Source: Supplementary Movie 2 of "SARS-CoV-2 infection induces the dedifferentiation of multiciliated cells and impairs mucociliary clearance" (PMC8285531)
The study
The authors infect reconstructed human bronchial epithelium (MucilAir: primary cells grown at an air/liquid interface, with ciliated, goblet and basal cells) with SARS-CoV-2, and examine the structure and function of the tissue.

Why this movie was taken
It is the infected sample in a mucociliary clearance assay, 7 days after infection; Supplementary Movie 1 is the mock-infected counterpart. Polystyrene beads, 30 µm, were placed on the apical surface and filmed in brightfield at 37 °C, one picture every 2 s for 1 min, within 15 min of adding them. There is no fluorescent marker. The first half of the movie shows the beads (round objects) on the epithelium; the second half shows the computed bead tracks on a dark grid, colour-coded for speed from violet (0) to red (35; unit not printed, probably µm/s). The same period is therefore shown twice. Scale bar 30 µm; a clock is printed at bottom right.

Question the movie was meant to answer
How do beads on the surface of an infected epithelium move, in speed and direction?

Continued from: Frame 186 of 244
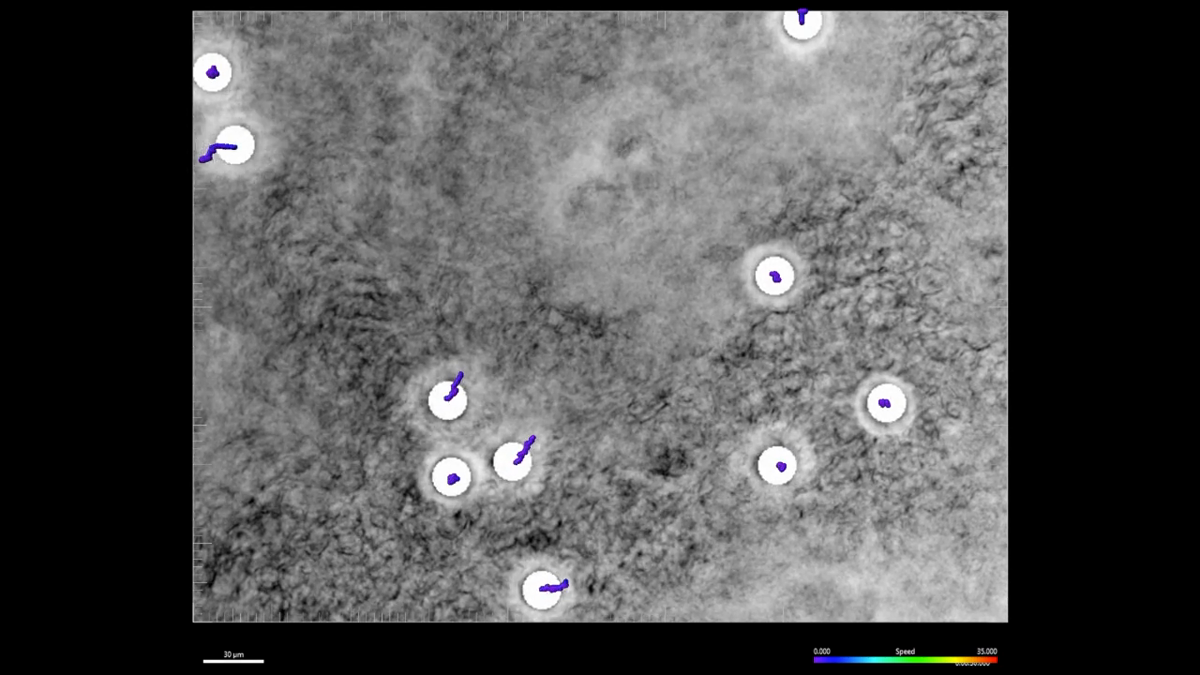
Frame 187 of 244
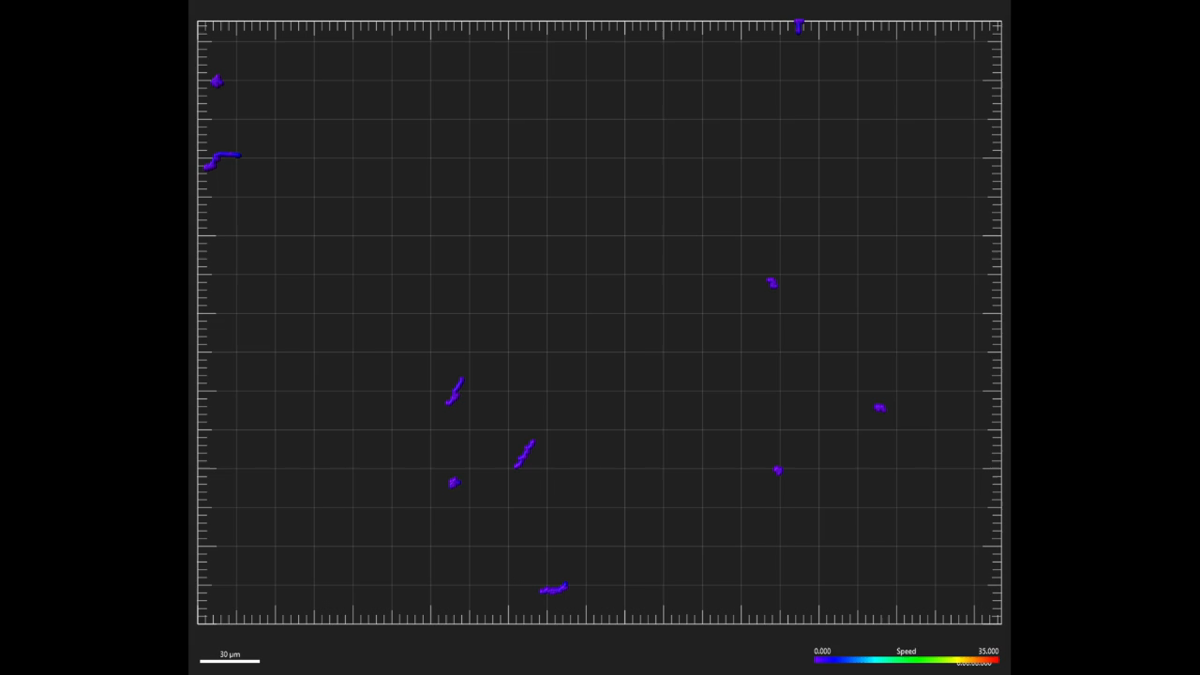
The epithelium does nothing new here: the view drops the tissue and rewinds the clock, leaving the same finished tracks, so this is a summary of its transport rather than a further step. Of ten beads, four were carried about 12-17 µm net, near 0.4-0.6 µm/s by the clock (half that at 2 s per picture). The other six stayed within knots or stubs of a few micrometres, one cut off by the field edge.

The two mobile group members, about 45 µm apart, have nearly parallel net paths although their steps were often out of time. That suggests a shared local drive, perhaps residual ciliary pushing or slow flow, against separate resistance from mucus. Capillary attraction alone should make both paths converge on the still bead, which the upper bead's does not; it remains possible for the other one, which turned toward the still bead at the end and nearly reached it. The bead beyond turns about 40-50° from them and the edge bead goes nearly opposite to it, so any common direction is local. Whether cilia are lost, stalled or poorly coupled remains unresolved.

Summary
A bronchial epithelium clears particles when multiciliated cells beat in a shared direction and pass that force to overlying mucus. SARS-CoV-2 is known to infect mainly ciliated cells in such cultures (PMC8007021). Here, seven days after infection, the epithelium moved 30 µm beads only by slow, local creep. Over 0-30 s on the printed clock, four of ten beads travelled about 12-17 µm net; the other six stayed within a few micrometres. The mobile beads changed pace out of step. The lower edge bead sped up from about 20 s and covered about 11 µm at 24-30 s, briefly reaching about 5 µm/s in the last second. Most of the surface texture kept its place, so no mucus sheet was seen moving, but a few patches about 15-25 µm across kept changing from picture to picture. Weak or poorly coordinated ciliary pushing against uneven mucus resistance fits best, but passive flow remains possible. The movie then replays the same period with tracks. It holds 31 pictures; at the stated 2 s each they span 1 min, so the 30 s clock probably counts 1 s per picture and these speeds would halve.

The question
The movie clearly answers how these ten beads move: slowly and without a common direction. Mobile beads average about 0.4-0.6 µm/s, and all tracks lie near the bottom of the 0-35 scale. Two group members follow nearly parallel paths, a third bead turns about 40-50° from them, and the edge bead goes nearly opposite; six beads barely move. Frames 1 and 93 show the displacement, 167 the growing tracks and 187 the final directions. In the mock movie, which also advances 1 s per picture, beads cross the field in broadly one direction at about 5-24 µm/s, typically 13, so even the mobile beads here are some 20-30 times slower, whichever clock is right. A few mock beads also stall for a while, so stalling alone is not specific to infection. The movies only partly address clearance: one field each cannot represent the tissue or prove that infection caused the failure, which needs replicates. They do not show whether cilia are lost, stalled or uncoordinated.

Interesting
1. Neighbouring beads behave differently: one group member stays still while two within tens of micrometres creep past the fixed texture. This could mean patchy ciliation or local mucus adhesion. A few small patches, some near the almost still beads by the strand-rich area, flicker or rearrange several times more than their surroundings; residual beating or loose cell debris could do this, and video compression limits the reading. The differences are certain, their cause is not. High-speed imaging of beating on the same field, then staining for cilia, mucin and viral protein, could separate these.

2. The edge bead creeps, nearly stops and restarts on almost the same line. This could be stick-slip through mucus under a persistent drive. I am moderately confident of the pause, less of the mechanism, as it rests on one bead. Faster tracking before and after washing or thinning the mucus would test it; dead-tissue controls would expose passive flow.

3. The pale bead near the strand-rich texture changes appearance between 0 and 24 s while moving only about 2 µm. It may be sinking, rising or rolling in mucus. Confidence is low, since focus drift could contribute. Z-stacks with fluorescent, surface-marked beads and labelled mucus would tell.

